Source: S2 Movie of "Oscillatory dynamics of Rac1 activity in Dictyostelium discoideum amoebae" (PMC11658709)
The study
The authors film fluorescent probes for the active, GTP-bound form of the small GTPase Rac1, a regulator of the actin cytoskeleton, in living amoebae, and compare what they see with a reaction-diffusion model.

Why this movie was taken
It is part of the basic description of active Rac1 in unstimulated vegetative cells, before a second protein is imaged alongside it. It shows an AX2 cell stably expressing DPAKa(GBD)-DYFP, a yellow fluorescent probe that specifically binds Rac1-GTP. There is one panel and one channel, shown in greyscale; brighter means more probe signal. Each frame is a single confocal section about 1 µm thick, through cells typically 5-10 µm thick. The printed clock runs from 0.00 to 132.87 s over 104 frames, about 1.3 s apart. There is no scale bar in the frames; the authors give an average cell perimeter of about 40 µm.

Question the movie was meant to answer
How is active Rac1 distributed in the cell, and how, if at all, does that distribution change over time?

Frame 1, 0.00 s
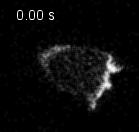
The system is one vegetative Dictyostelium amoeba, whose shape depends on a thin actin cortex under the plasma membrane. Rac1 is a switch for that cortex: GEFs load it with GTP, GAPs promote GTP hydrolysis, and inactive Rac1 can be held in the cytosol by GDI. In other work, Rac1-GTP at the membrane drives branched actin assembly through SCAR/WAVE and Arp2/3, and also binds DGAP1, which with cortexillin stabilises the cortex away from the front. The DPAKa(GBD) probe is recruited from the cytosol wherever Rac1-GTP accumulates, so it reports active Rac1, not total Rac1. With no chemoattractant imposed, any pattern must come largely from the cell itself, and the movie asks whether it stays put.

At the start the cell is already strongly polarised. Active Rac1 is concentrated along one end, where the membrane carries short, pointed projections, probably an actin-driven leading edge. A second, weaker and more diffuse arc lies on the opposite side, while the flanks between them and the cytoplasm are nearly empty of probe. The cell therefore holds two unequal Rac1-active domains. The weak one could be newly forming or fading, or membrane cut obliquely by the thin section; one frame cannot tell, nor show which way the cell is moving.

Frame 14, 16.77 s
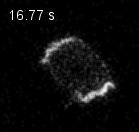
The cell is relocating its stronger Rac1-active domain along the membrane while building up the weaker one, and both move the same way around the perimeter. The strong domain first extends at one end into a thin projection. From about 8 s, Rac1-GTP disappears from its other end, leaving that flank nearly bare by 16.77 s, and the thin projection has mostly withdrawn. A corner within the domain stays roughly in place as the signal beyond it vanishes, so this is mainly a change in where Rac1 is active, not the whole cell turning. Probably GEF-driven activation gains on one side while GTP hydrolysis and release to the cytosol win on the other.

The opposite arc grows brighter and sharper, settling the earlier doubt: it was strengthening, not fading. It also lengthens by about 25° into the flank the strong domain is leaving, while its far edge stays put. The axis joining the two domains has therefore turned by about 25°, and they now face each other at similar strength across probe-poor flanks. They may compete for a shared pool of inactive Rac1, though the probe cannot show that pool.

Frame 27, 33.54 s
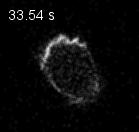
The cell loses one of its two Rac1-active domains: the originally dominant one collapses and leaves the opposite domain in charge. The two coexist at similar strength until about 25 s. Then the old domain dims along most of its length rather than sliding away, and by 33.54 s only faint patches remain. Its angular projections smooth out and that end draws inward, as expected if Rac1-driven actin assembly there is failing, though actin itself is not imaged.

The other domain has already reached its full brightness by about 20 s and does not brighten further as the old one fails. It only lengthens, mostly before the collapse, by extending one edge while the other stays put, and its border becomes ruffled. It advances little, so the cell mostly shortens and rounds.

Because its brightness holds steady, whole-cell bleaching cannot explain the collapse, although some fading could reflect membrane tilting out of the section. The steady survivor also gives little support to a simple seesaw over a limited Rac1 pool; local inactivation is at least as likely. A thin, weak line now also marks one formerly bare flank, perhaps low-level Rac1 activation spreading there.

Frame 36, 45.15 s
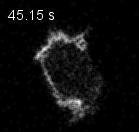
The cell is becoming two-ended again: Rac1-GTP returns to the collapsed end while the opposite domain stays active. A thin arc of active Rac1 forms there by about 38 s, brightens sharply after 41 s, and pushes out an irregular projection by 45.15 s. It does not re-form where the old domain was brightest but at that end's edge nearest the linking flank, roughly 45° farther around in the sense of the earlier shift, while the old domain's other half stays diffuse and dim. Activation precedes the clearest protrusion, as expected if Rac1 drives actin assembly. The takeover I described was therefore temporary, not settled.

The other domain keeps its brightness and broadens, growing a pointed corner at one side and a small ring-like fold with a thin spike at the other. The ring is perhaps a sectioned ruffle or small macropinocytic cup. Its persistence argues against strict winner-takes-all competition, though a shared Rac1 pool could still limit both ends.

The thin flank line has strengthened, confirming that it was real, and now links the two domains along a smooth, straightened edge, while the opposite flank stays nearly bare. Ruffles are confined to the ends, so probably weak Rac1 activity alone does not trigger protrusion.

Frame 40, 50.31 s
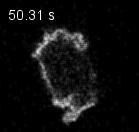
The cell is consolidating its two-ended state: the revived end now spreads Rac1-GTP along its membrane toward the bare flank. Beyond the projection, the diffuse probe signal of 46 s becomes a weak edge by 47.7 s and a bright, continuous line by 50.31 s, while the projection itself fills out into a compact lobe. The gradual extension fits local positive feedback, with active Rac1 promoting activation next to it, though membrane turning upright in the section could also sharpen the line. This spread runs against the sense of the earlier shift, and the axis joining the two domains barely turns meanwhile. The older active stretch now bends inward behind this edge, perhaps the base of a ruffle or fold.

The opposite domain keeps its strength and reshapes its ruffles, so this growth has no obvious cost there, and any shared Rac1 pool is not yet visibly limiting. Its ring-like fold persists without detaching inward, so no macropinocytic uptake is shown, and its spike fades. A bulge on the probe-poor flank flattens without narrowing the cell overall, while the linking flank line persists without ruffling.

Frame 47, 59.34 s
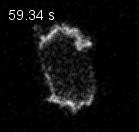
The cell keeps both Rac1-active ends but confines activity more tightly to them, pulling back the projection while leaving its cortex active. A continuous line of Rac1-GTP crosses the projection's base by about 53 s, supporting the idea that the inward bend was the base of a ruffle. The lobe beyond then dims and shrinks to a small point by 59.34 s. Rac1 activity thus outlasts this protrusion; probably local actin turnover and cortical tension withdraw it, though neither is imaged.

Rac1-GTP first spreads from this end up the probe-poor flank, then retreats after 54 s, so self-reinforcing activation appears to meet a limit there, perhaps GAP activity. The linking flank line also breaks up, starting nearest the opposite domain, whose adjoining corner fades and rounds off. That domain nevertheless stays bright: it extends a thin spike that fades by 59.34 s, and its ring-like fold condenses into a pointed projection without visible internalisation, making macropinocytosis less likely.

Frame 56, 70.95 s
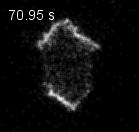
The cell keeps both Rac1-active ends but redistributes activity within each. At the revived end, the corner beside the probe-poor flank first strengthens and pushes out two small projections by 63 s. From about 67 s it loses Rac1-GTP, and by 70.95 s it has smoothed and drawn inward to a faint edge. The other half of that end meanwhile brightens into a straight band, so inactivation is local, not a failure of the whole domain. Rac1 released from the corner may be reactivated next door, though freed probe or a more upright membrane could also contribute.

At the opposite end, the pointed projection lengthens into a spike by 63–64 s. The notch beside it then fills out, leaving one continuous Rac1-active edge reaching a broad corner, while the end's apex advances slightly. Probably branched actin fills in behind the spike.

The linking flank line briefly reconnects around 63 s, so its earlier breakup was not final, but it then largely disappears, leaving both flanks poor in active Rac1.

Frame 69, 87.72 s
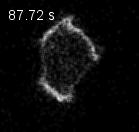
The cell keeps its two opposed Rac1-active domains but shifts both in the same sense around its perimeter. The domain opposite the revived end gradually extends its active edge along the probe-poor flank, while its other corner, beside the linking flank, smooths and draws back slightly. The revived end does the reverse: the faint edge beside the probe-poor flank disappears by about 76 s, and its bright band then curves and moves toward the linking flank. Its tip draws inward and the cell tapers toward this end.

Activation therefore probably advances at one edge of each domain while GAP-driven inactivation or release from the membrane follows at the other. The cell is not simply turning as a unit, since the opposite end's apex hardly moves, but shape change may contribute.

That apex ruffles with short-lived projections until about 83 s, without net advance. Neither domain eliminates the other, so any shared pool still supports both. A thin linking flank line is faintly visible again at 87.72 s.

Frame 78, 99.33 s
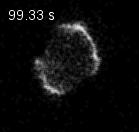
The cell continues to carry both Rac1-active domains around its perimeter in the same sense, now by clear gain at one edge and loss at the other. The domain opposite the revived end loses Rac1-GTP from its shoulder beside the linking flank between 88 and 93 s, while its other edge lengthens along the probe-poor flank. The bare shoulder then draws inward and the pointed apex flattens by 98 s. Signal loss therefore precedes most of the shape change, strengthening the case for local inactivation over simple cell turning, though membrane tilt may add to the fading.

The revived end advances into the linking flank: a weak, diffuse bulge appears by about 95 s, then brightens into a projection by 99.33 s, as its old tip pulls in. That formerly smooth flank can thus protrude once Rac1 activity rises, although which came first is unclear. The coordinated shift resembles a travelling activation pattern, probably self-activation followed by delayed inhibition or local depletion of inactive Rac1.

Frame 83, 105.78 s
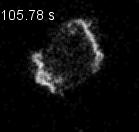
The cell builds the revived end's new projection into a broad, ruffled, Rac1-active region, as both domains keep shifting the same way around its perimeter. Probe signal first fills the projection diffusely, then strengthens as two points push out by about 103 s. By 105.78 s it has resolved into a folded bright edge with a weaker patch behind it. The broad signal is probably ruffled membrane cut obliquely, rather than active Rac1 released into the cytosol.

This end's older stretch loses much of its signal by about 102 s, then largely regains it from 104 s. Local inactivation is therefore quickly reversible here, which argues against a long refractory period, yet it does not stop the overall shift: the axis joining the domains turns by roughly another 10°.

The opposite domain keeps losing Rac1-GTP from its shoulder beside the linking flank, leaving diffuse signal. Its middle straightens but stays bright, while its corner near the probe-poor flank thickens into a small lobe after a brief spike, without clearly extending farther along that flank. Both ends remain active, so strengthening one still does not extinguish the other.

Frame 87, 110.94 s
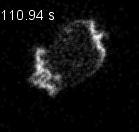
The cell keeps both Rac1-active domains and now turns activity into new ruffles at each. In the domain opposite the revived end, the straight middle was already rich in Rac1-GTP, yet a spike appears there only at about 109.5 s. By 110.94 s it has a bright base, and the edge zigzags. Active Rac1 thus preceded this protrusion by several seconds, so something else probably sets its timing, such as local SCAR/WAVE activation or membrane tension. One corner of this domain thins from a thick lobe into a smooth line tapering along the adjoining flank, while the arc at its other side dims, probably local inactivation.

The revived end pushes its ruffles out into a broad, pointed lobe from about 108 s. Folded bright lines cross the lobe and its base, most likely sectioned ruffles; a ring-like fold could be a cup, but no uptake is seen. Both ends protrude together, giving no sign that either starves the other of Rac1.

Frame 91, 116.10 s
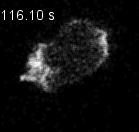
The cell is pushing its revived end outward and loading the new protrusions with active Rac1, while the opposite domain contracts. The lobe sends out a thin, weakly labelled spike by 112 s, whose tip becomes rich in Rac1-GTP only from about 115 s. Here extension comes before strong signal, so Rac1 probably reinforces this protrusion rather than simply starting it, although a thin spike leaving the section would look weak. Beside it, a second bulge swells outward from about 113.5 s and fills with signal, probably ruffled membrane seen obliquely. The ring-like fold opens into a line across the lobe's base, making a closing cup unlikely. The corner beyond the lobe dims and draws back.

In the opposite domain, the notches beside the spike fill in and the edge advances slightly into a smoother front, resembling the earlier filling-in at about 64–71 s. Its outer ends lose Rac1-GTP and its middle dims somewhat. This modest trade-off hints at a shared Rac1 or probe pool, though focus could contribute.

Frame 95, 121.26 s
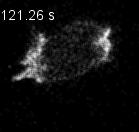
The cell is turning the revived end into a broad, multi-pointed front and, at the same time, re-arming the opposite domain. At the revived end the spike lengthens outward and Rac1-GTP now lines its whole length, not just its tip, consistent with Rac1 sustaining a protrusion already under way. The far corner of this end extends into a second narrow projection from about 118.7 s. The bulge between them loses its brightest patch and gains a small point. The fold across the base largely fades, and the nearer corner pulls inward yet keeps a bright spot, so active Rac1 again does not guarantee extension.

In the opposite domain, one corner brightens by 118.7 s and then sharpens into a spike, with diffuse signal behind it, probably ruffled membrane. The arc beyond its other corner dims, so activity concentrates locally, perhaps through self-activation.

The trade-off I suggested at 116 s was short-lived: the opposite domain recovers while the revived end keeps protruding. A shared pool could still matter, but neither end is suppressing the other.

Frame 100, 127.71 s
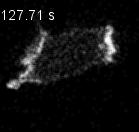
The cell is converting narrow protrusions into broader structures at both ends. At the revived end, the spike's tip loses Rac1-GTP from about 122.5 to 125 s while staying extended, then swells into a bright, rounded knob by 127.71 s. This weakens my suggestion that continuous Rac1 activity sustains the spike, unless the tip briefly left the section; renewed activity probably drives the widening, though rounded membrane could add signal.

Beside it, the bulge's diffuse signal fades and a sharper Rac1-active line remains along its base, much as at 53–59 s. The ruffle is probably withdrawing or tilting out of section while the cortex beneath stays active. The nearer corner also trades its bright spot for a thin line.

In the opposite domain, the corner spike blunts, the jagged edge largely fills in and Rac1-GTP concentrates into a thick, bright band that advances slightly. One flank flattens, narrowing the cell. Both ends remain active, so their coexistence is persistent.

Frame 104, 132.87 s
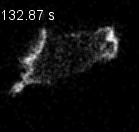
The cell ends the movie still two-ended, spreading the opposite domain's thick Rac1-active band into a rounded lobe. From about 130 s one half of the band bows outward and thins, while Rac1-GTP curls around both corners onto the adjoining flanks; the indented stretch between the two halves stays brightest. Probably actin assembly pushes the membrane out as activation spreads sideways, though membrane unfolding could also thin the band. Just behind it, a weak patch becomes ring-like by 130.29 s, a compact spot by 131.58 s, then fades. It may be a sectioned fold or small cup, but no vesicle is seen moving inward.

At the revived end, the knob narrows to a tapered, frayed tip, so the broadening I described there was brief. The diffuse ruffle beside it largely resolves into a continuous active line.

The axis joining the domains has barely turned since about 120 s, so the shift around the perimeter has stalled as the cell elongates. Over 133 s, active Rac1 was thus mostly confined to two opposed domains, whose axis turned by about 140° in one sense without an imposed cue, slowing at times, even though one domain collapsed and revived on the way.

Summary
Rac1 is a membrane switch: GEFs load it with GTP, GAPs turn it off, and in other work its active form drives SCAR/WAVE–Arp2/3 actin assembly. The probe shows where Rac1-GTP accumulates. This amoeba began with one strong Rac1-active end and a weak opposite arc (0 s). The arc strengthened by 17 s, and the strong end had collapsed by 34 s. The collapsed end revived from about 38 s and protruded by 45 s, making the cell two-ended again. Beneath these changes, both domains shifted the same way around the perimeter from the start: their axis turned by about 140°, slowly between about 34 and 71 s, fastest from 71 to 116 s, and hardly at all after 120 s. The opposite domain gained Rac1-GTP continuously at its leading edge but lost it in steps at its trailing edge. From 99 s the revived end built ruffles, lobes and spikes in a formerly smooth flank, while the other end formed a rounded lobe by 133 s. Self-activation with delayed local inhibition probably explains this, but GEFs, GAPs, inactive Rac1 and actin were not imaged.

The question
Active Rac1 is concentrated at the cell border, mostly in two opposed domains separated by probe-poor flanks, with little signal in the cytoplasm. The pattern rotates: the two domains travel around the perimeter together, at about 1° per second on average, without an imposed cue, while each also strengthens, fades and changes shape. The movie answers this clearly for one cell in one thin section. Frames at 0, 16.77, 70.95, 99.33 and 121.26 s show the successive orientations of the axis; 25–34 s shows one domain collapsing and 38–50 s its revival. It answers only partly for the species: one cell cannot show how common the pattern is, 133 s covers less than half a turn, so regular rotation is not established, and membrane tilt could contribute to some changes.

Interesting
1. The axis joining the two domains turned by about 140° in one sense while the domains stayed broadly opposed. This is probably a rotating activation pattern: until about 45 s the opposite domain's leading edge advanced while its trailing edge stayed put, which a rigidly turning cell would not show. In another cell from the same study, with a stationary pair of domains, the axis wandered by only about 40° over 227 s. Confidence is moderate to high that the pattern moved, but lower for the mechanism, because the cortex has no fixed landmark. Volumetric imaging with a cortical or nuclear reference would separate pattern movement from cell turning.

2. Rac1 activity and protrusion are loosely coupled. Activity preceded protrusion at 38–45 and 109.5 s, followed spike extension at 112–115 s, and outlasted withdrawal at 53–59 s. Another step, such as SCAR/WAVE activation or membrane tension, may set the timing; in macropinocytic cups of this species the active Rac1 patch is also broader than the ring of active SCAR (PMC5154761). Confidence is moderate, since thin spikes can leave the section. Imaging the probe with SCAR and F-actin, plus local optogenetic Rac1 activation, would test this.

3. One flank carried a thin Rac1-active line from about 30 to 54 s without ruffling, ahead of where the collapsed domain re-formed. It may mark activity below a protrusion threshold, or Rac1 engaged with DGAP1–cortexillin; DGAP1 binds Rac1-GTP and is thought to suppress Rac1-driven actin assembly (PMC13299636). Confidence is low to moderate. Co-imaging DGAP1 and examining DGAP1-null cells would help.

